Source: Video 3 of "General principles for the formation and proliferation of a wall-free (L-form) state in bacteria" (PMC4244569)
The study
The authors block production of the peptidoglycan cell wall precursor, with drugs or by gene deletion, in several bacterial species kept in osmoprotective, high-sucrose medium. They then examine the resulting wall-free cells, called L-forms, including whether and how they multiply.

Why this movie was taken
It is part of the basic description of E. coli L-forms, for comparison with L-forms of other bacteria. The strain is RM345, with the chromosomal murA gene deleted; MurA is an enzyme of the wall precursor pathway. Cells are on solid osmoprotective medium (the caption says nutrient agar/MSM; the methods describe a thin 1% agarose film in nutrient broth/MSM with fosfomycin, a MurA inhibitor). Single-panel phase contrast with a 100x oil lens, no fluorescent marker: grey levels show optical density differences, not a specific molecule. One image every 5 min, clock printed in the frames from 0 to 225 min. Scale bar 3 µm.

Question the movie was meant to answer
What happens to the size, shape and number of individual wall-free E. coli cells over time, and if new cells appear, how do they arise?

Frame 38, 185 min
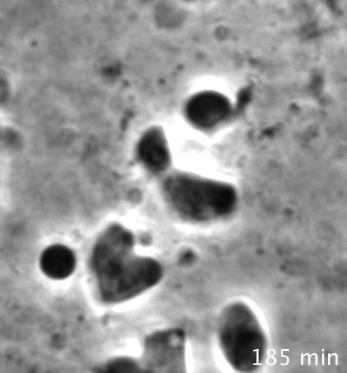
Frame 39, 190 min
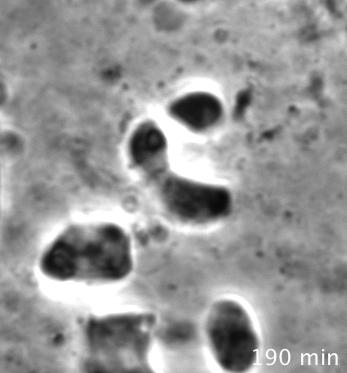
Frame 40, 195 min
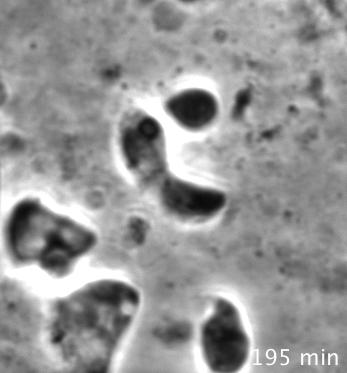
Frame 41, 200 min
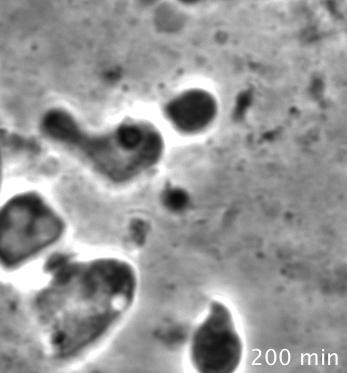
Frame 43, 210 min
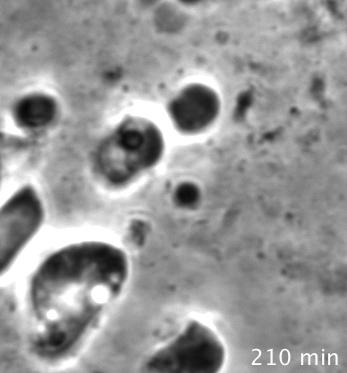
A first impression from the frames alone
A growing L-form overruns a static sphere, whose dense body is lost within 5-10 min: possible fusion or engulfment. Seen: the two cells are separate at 180-185 min. At 190 min they share one outline, with a paler, ring-marked end at the sphere's former place. At 195 min a pale, ring-edged body bulges there, and at 200 min only irregular dense fragments remain near the site. These later merge with the outline of the vacuolated cell. Mixing of cytoplasm between wall-free Gram-negative cells would matter because it would oppose multiplication and could exchange DNA. Established: bacterial protoplasts can be fused artificially. Inference: spontaneous fusion, wrapping of one cell around the other, or contact-triggered lysis could each explain this. Simple overlap should have left the sphere dark.

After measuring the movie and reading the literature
Round cell breaks up where another passes
In one event, a moving wall-free E. coli cell overlapped a sphere that had not grown for over two hours, and when it moved off only irregular dark pieces lay at that spot; this looks more like a stuck body breaking up in place than two cells fusing, but the movie cannot show the cause.

Whether the two cells fused cannot be decided: no content marker, membrane dye, z-stack or fast imaging exists. The count is one event in six movies opened, with no clear repeat in the only other E. coli movie.

The first reader's observation holds. A moving wall-free cell and a round neighbour are separate at 185 min and share one outline at 190 min. By 200 min the first cell is off the site and irregular dark pieces lie there. In a fixed disc over the sphere, the very dark fraction falls from 0.99 to 0.68, 0.09 and 0.06, and over half of the upper-left quadrant is bright at 200 min. Drift is at most 4.7 px. Two cautions remain: bright halos spill over this area, and the pieces already touch a second cell.

The sphere was odd before contact. It condensed abruptly between 30 and 35 min, then showed no net growth for about 145 min. It may have been dormant or dead; this is inference.

The best reading is that a cell slid over or under a stuck sphere, which broke up in place (about 60%). Pieces remain at the site, and the shared outline at 190 min is smaller than the two cells together (3626 against 4358 px). A nearby dark spot stays in place and visible under a cell in frames 38-43, so static objects show through.

Several measurements go against this or weaken it. Patch correlation does not link the ringed body at 190-195 min to the pieces at 200 min, nor the pieces to the ring-like mark at 220-225 min. The joint outline is 583 px larger than the moving cell by 195 min, about 60% of the sphere's area, though it then includes the protruding body; the cell's prior growth was uneven. The spot control fails from frame 44. Transfer of contents or fusion therefore keeps about 15%, and wrapping with release about 12%; an intact, covered sphere has 8%, and pieces belonging to the second cell 5%. Whether contact caused the break-up is untested.

The paper's text describes growth, protrusion and division, and Figure 3B omits the sphere. The nearest study opened shows induced, marker-proven fusion of Kitasatospora L-forms. What remains new is one unexplained E. coli event of modest interest.

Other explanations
1. Fusion with mixing or transfer of some contents, about 15%. For: one shared outline, dense disc lost, joint area rises by 583 px by 195 min. Against: pieces remain at the site; outline below the sum of areas; no content marker.
2. Transient wrapping or partial engulfment, then release, about 12%. For: ring mark at 190-195 min; the upper cell carries a ring-marked dense body for about 50 px (by eye). Against: here the body is not carried away.
3. Intact sphere, only covered, about 8%. For: ring-like mark at 220-225 min. Against: bright, partly uncovered disc with irregular pieces at 200 min; halos limit this.
4. The pieces at 200 min are a lobe of the second cell, and the sphere's fate is unknown, about 5%. For: they touch that cell and the correlation with the earlier ringed body is low. Against: they lie at the sphere's own site.
Contact-triggered lysis, crushing and coincidental lysis of a dying sphere cannot be separated. Drift and repeated frames were excluded; focus was judged by eye from neighbouring debris.

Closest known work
Nearest opened: PMC9430406. Kitasatospora viridifaciens L-forms fuse when induced by centrifugation or PEG, about 1-1.5 per 100,000 cells, and by lipopeptides, proven with two markers. Same: contact and fusion of L-forms. Differs: other species, induced, mixing proven. Left as new: one unforced E. coli contact ending with a broken-up sphere; no mixing shown.
PMC9500057 (opened): K. viridifaciens L-forms take up DNA, dextran and 150 nm particles in internal vesicles. Differs: cargo far smaller than a cell.
PMC5123018 (opened by keyword): Listeria L-forms proliferate by internal and external vesicles. Same: bodies inside L-forms. Differs: made by the cell itself.
PMC7991099 (opened by keyword): E. coli L-forms are amoeboid and lyse when the outer membrane fails. Same: organism and lysis. Differs: no cell-over-cell event in the passages read.
PMC7264237 (abstract only): vacuoles in Lelliottia spheroplasts.

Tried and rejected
Radial-symmetry tracking: finds the free sphere (0.89 at 57,261, frame 38) but its best centre wanders in frames 40, 45 and 46, so not used. Patch correlation: mixed, and mostly against one persisting body. Area balance: weak, as above. Spot control: good in frames 38-43 only. Video 4 as replicate: spheres cannot be followed. Integrated darkness was not used as mass because phase contrast is not additive. Searches for spontaneous E. coli L-form fusion gave no match.

